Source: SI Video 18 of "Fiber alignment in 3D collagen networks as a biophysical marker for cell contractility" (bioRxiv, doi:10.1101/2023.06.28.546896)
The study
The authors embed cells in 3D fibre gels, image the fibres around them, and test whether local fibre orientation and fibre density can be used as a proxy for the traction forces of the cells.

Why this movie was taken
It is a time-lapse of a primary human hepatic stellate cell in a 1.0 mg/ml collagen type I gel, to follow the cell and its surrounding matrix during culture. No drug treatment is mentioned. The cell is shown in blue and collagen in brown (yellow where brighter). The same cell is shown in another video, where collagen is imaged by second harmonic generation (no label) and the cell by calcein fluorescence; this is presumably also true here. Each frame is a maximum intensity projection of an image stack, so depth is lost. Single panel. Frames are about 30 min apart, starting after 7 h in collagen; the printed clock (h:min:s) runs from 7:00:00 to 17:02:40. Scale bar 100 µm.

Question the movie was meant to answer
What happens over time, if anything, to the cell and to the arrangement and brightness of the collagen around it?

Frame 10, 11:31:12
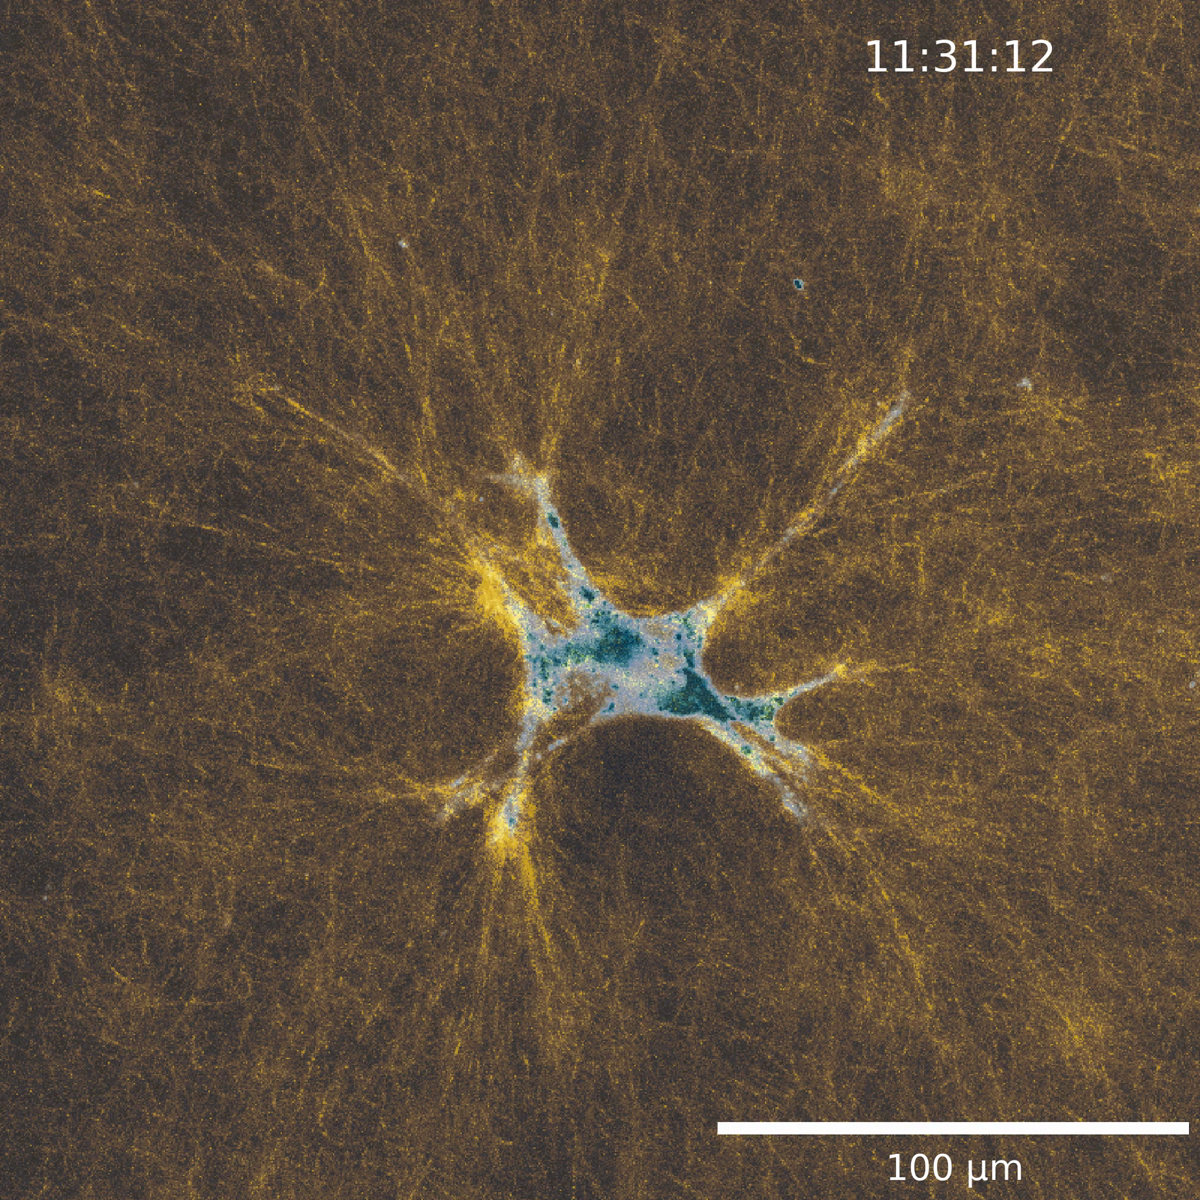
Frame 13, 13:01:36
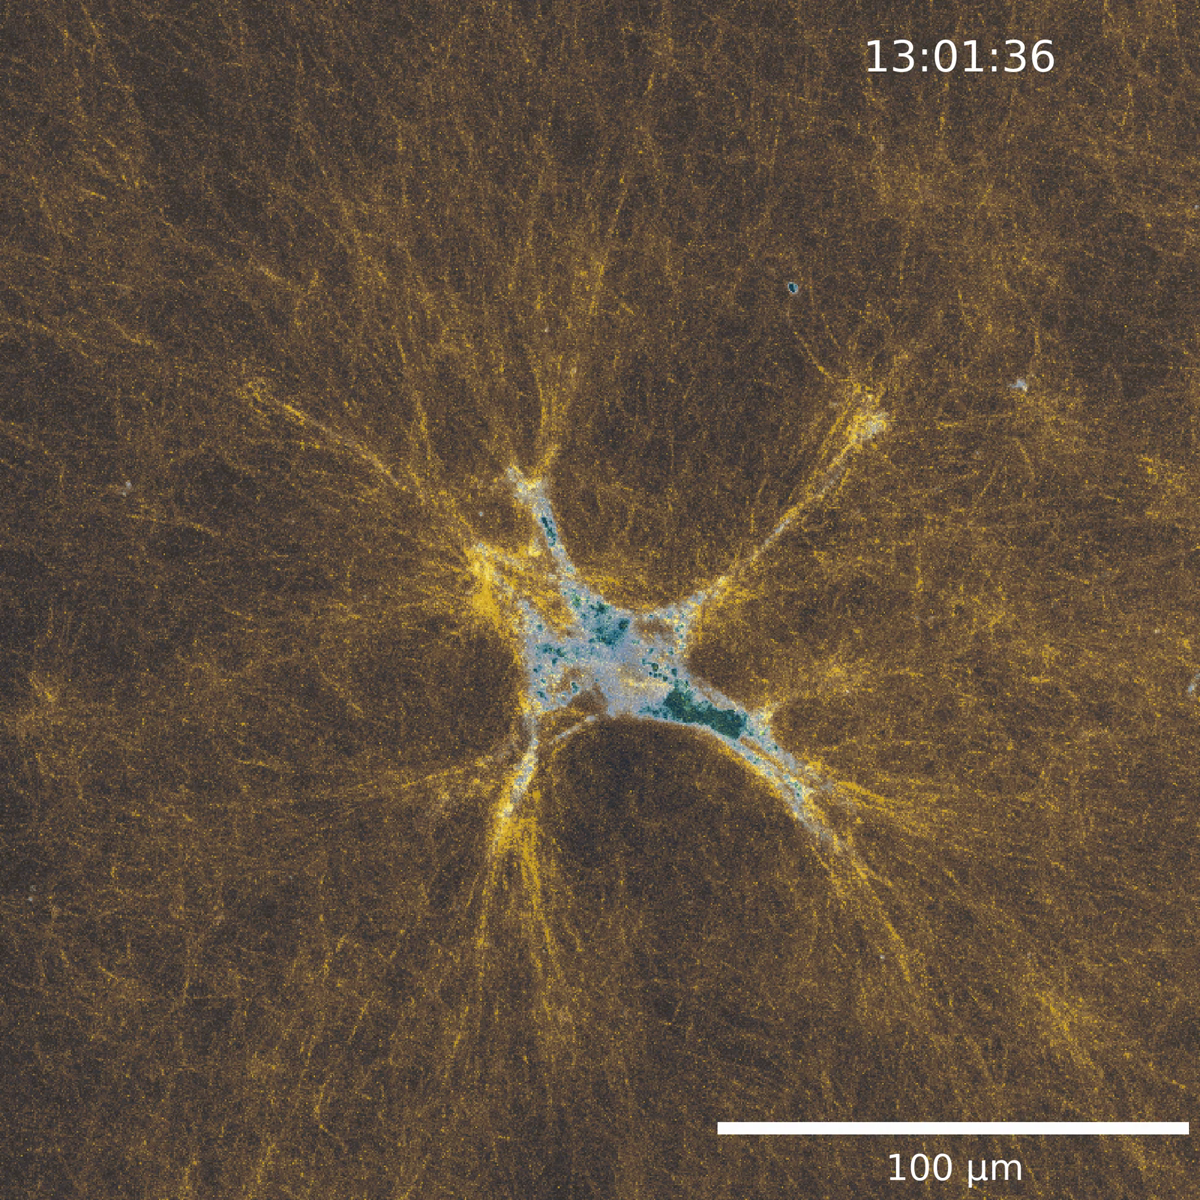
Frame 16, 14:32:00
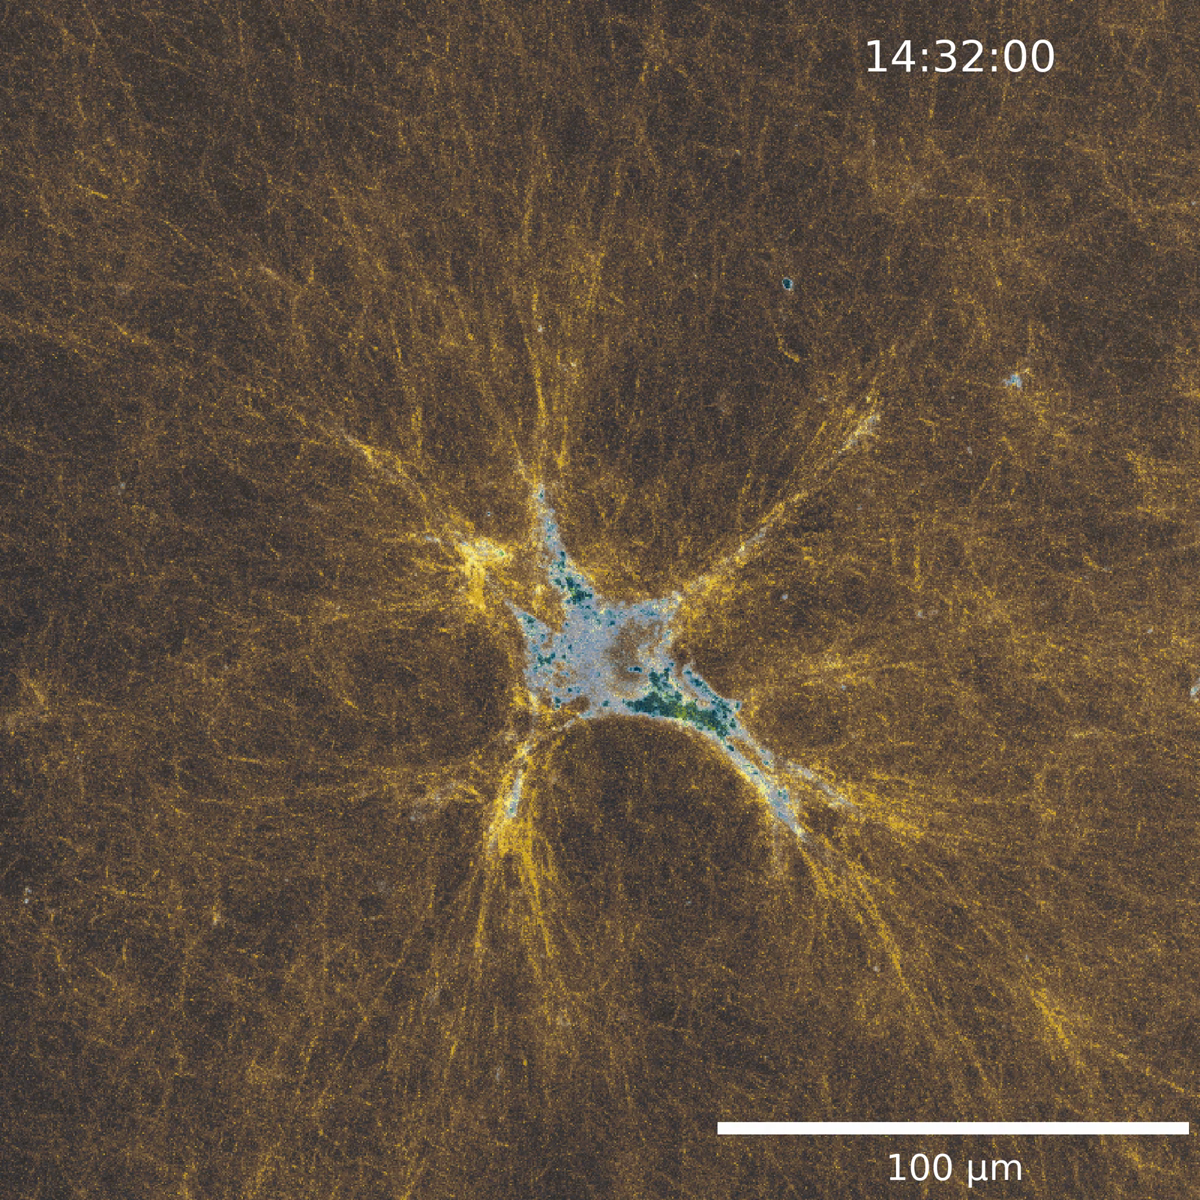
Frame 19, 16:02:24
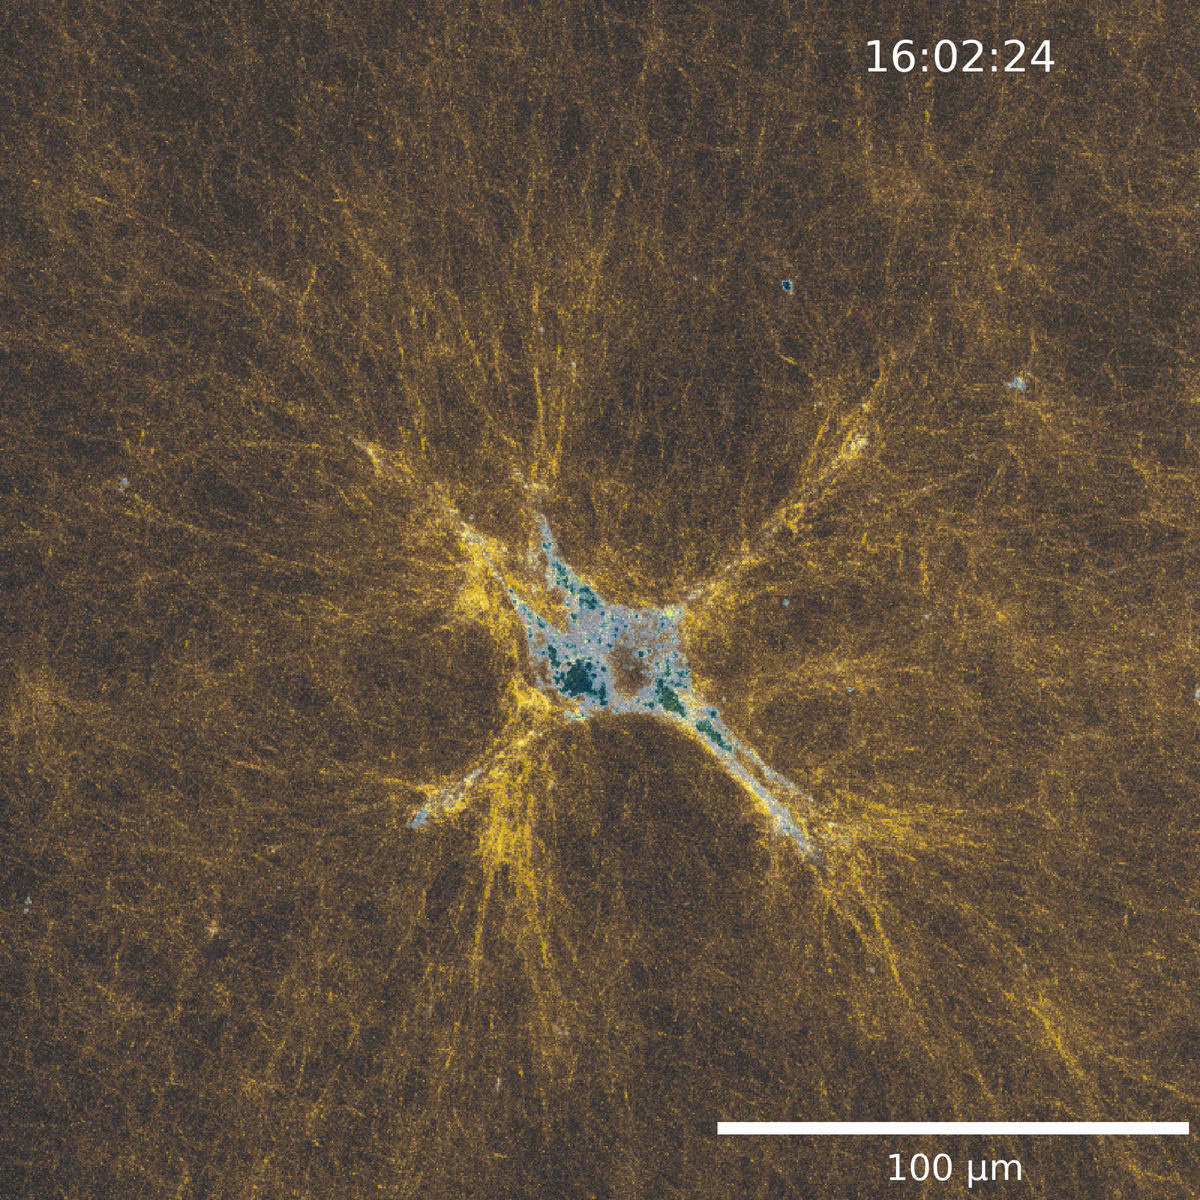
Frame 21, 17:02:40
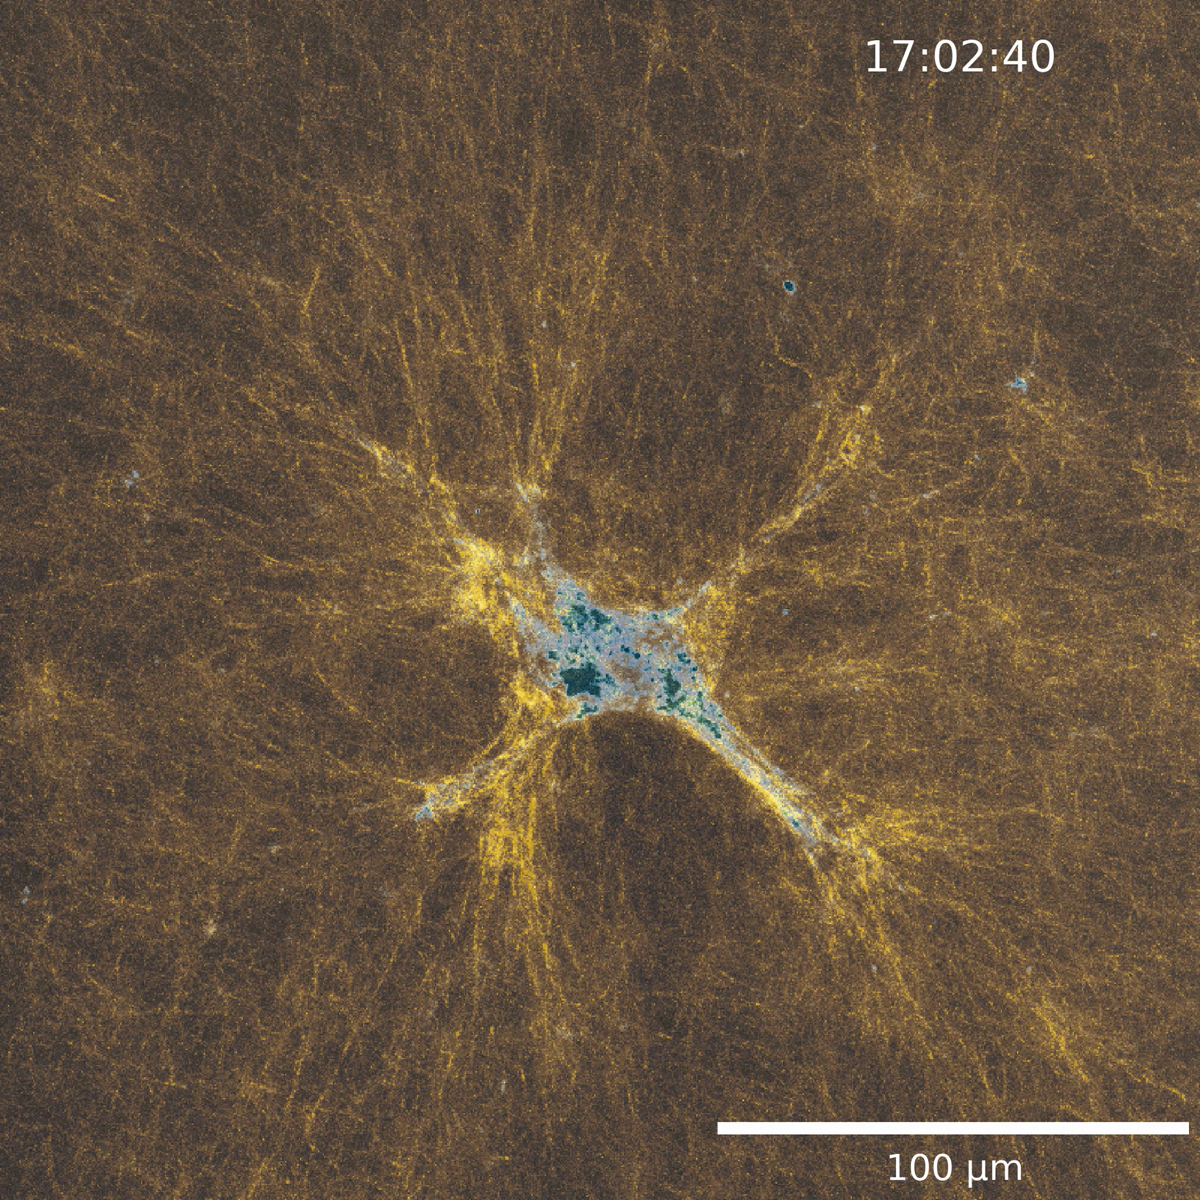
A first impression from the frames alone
Far-field convergence partly reverses while local fans remain, so alignment and displacement give different readings of pull. Per the notes, matrix above and below the cell converges until about 13:01 and then gives back roughly half of this by 16:02. Over the same hours the lower-right fan and the lower-left tuft fibres stay aligned. The inference is that far displacement follows current net pull, whereas local alignment integrates pull over time or has a plastic part. Projection and field drift limit confidence.

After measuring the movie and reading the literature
Collagen partly springs back around one cell
In one liver stellate cell, the collagen above and below was drawn together for about six hours and then sprang back by about 40 percent, but alignment in the four fibre bundles at the arms followed no common rule, so the movie cannot say whether alignment remembers past pull.

What could not be tested comes first. There were no raw stacks and no force-free reference, so axial motion and the split between elastic and plastic strain stay open. Fig. 2 and SI Fig. 3, which show stellate cells, were not opened.

The question was whether collagen far from a stellate cell springs back while fibres at its arm tips stay aligned, so that displacement reads present pull and alignment reads past pull.

The spring-back is real in this one cell. Matrix above and below it drew together by about 4.4-4.65% up to frame 13 (13:01), gave back about 1.8% by frame 18 (15:32) and then stayed. Direct matching of frames 13 and 18, both ways, agrees. The return is nearer 40% than half. It has one axis: there was almost no horizontal convergence or recoil. Most of it is below the cell; the upper-left quadrant does not recoil. Swelling or magnification change is thus unlikely, and the companion movie moves the opposite way at the same clock times. That movie has its own partial reversal, earlier and horizontal.

The second half of the claim is undecided. By eye, the arm at the lower-left tuft fades, a new arm points left and the top arm shortens during the recoil. Release of these arms is a plausible cause, but it is inferred. Four bundles were followed with their matrix. The lower-left tuft loses 36% of its displacement and, later, some density and alignment. The top fan loses over half its displacement, yet its alignment first rises and ends unchanged, which favours memory. The lower-right fan hardly recoils and gains density, but its alignment dips from its peak; since its arm still holds it, it cannot show memory. The upper-left bundle changes within noise. The alignment losses are at most about two background SD and shrink in larger boxes. So neither memory nor agreement is shown.

Sensitivity is a further limit. Stretching frame 13 artificially by up to 4% leaves the whole-field orientation index almost unchanged. A 2% recoil could not have lowered it, so a steady index needs no plasticity.

The principle is in print. The source paper says traction microscopy sees elastic deformation only, while orientation and intensity hold both parts, with about 30% relaxation after cytochalasin D. Around smooth muscle cells, recoverability rises with distance; plastic residues are measured in collagen; displacement is known to follow protrusion and retraction. What is left is one undrugged, one-axis recoil, where a fibroblast study found no reverse motion: a modest new case of a known kind.

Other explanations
(1) Reader's account, far displacement = current pull, local alignment = memory or plasticity. For: the top fan keeps its alignment while recoiling 1.8 of 3.2 µm, and tuft coherence does not fall until after frame 17. Against: the lower-right fan is still held, so its stability is not memory; the tuft's density and alignment fall later. The whole-field index cannot test this: synthetic vertical stretches from -4 to +4% change it only 0.125 to 0.123, and 0.160 to 0.177 in upper/lower sectors, near frame scatter. About 20%, and compatible with the main account.
(2) Gel-wide relaxation or an unseen neighbour pulling vertically: flat far profile speaks against, but the 256 µm field has no unstrained reference. About 12%.
(3) Axial drift or change of layers: correlation 0.6-0.7 and steady sharpness (hi/mid 0.84-0.87) speak against; untested without stacks. About 7%.
(4) Light damage lowering contractility: calcein falls and Video 19's cells deteriorate; against, no horizontal recoil and lower-right density rises. About 6%.
Rejected: isotropic swelling or magnification change, because only one axis recoils.

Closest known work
Nearest: PMC3382645 (opened): single smooth muscle cells in collagen; cytochalasin D only partly reverses displacement, reversibility grows with distance, also around a cell-free suction pipette. Same: partial far recoil over a less recoverable near zone. Differs: drug release, smooth muscle, no alignment curve. Left as new: a partial recoil without drug in one stellate cell, on one axis. PMC6472805 (opened): displacement recoverability and plastic residue, by lysis. PMC5635002 (opened): bundles persist after cytochalasin D, more with time. PMC6946139 (opened): matrix displacement follows protrusion and retraction in endothelial sprouts, so undrugged coupling is known. PMC2764386 (opened): fibroblast pseudopods pull fibres; late lower net displacement was not reverse motion, unlike here. PMC5206731 (search result only): alignment vectors over time around tumour spheroids. Papers were read as passages, not in full.

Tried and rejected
Magnification or swelling (one axis, nonlinear profile). Shared stage event (opposite sign in Video 19). Chaining error (two-way direct matching). Focus loss or spliced frames (steady sharpness, no duplicates). Raw brightness (background red 64 to 91; only side-subtracted intensity used). Whole-field orientation: 45-70 µm shell 0.13 to about 0.15 during recoil, not evidence of memory because the index is blind to such strain. Spearman values of coherence with displacement (-0.96 and -0.89 tuft, -0.77 lower right, 0.74 top, 0.34 upper left) follow the shared slow rise and are not proof. My own first reading, that alignment and displacement agree at each arm, is withdrawn: the top fan and lower-right fan go against it.

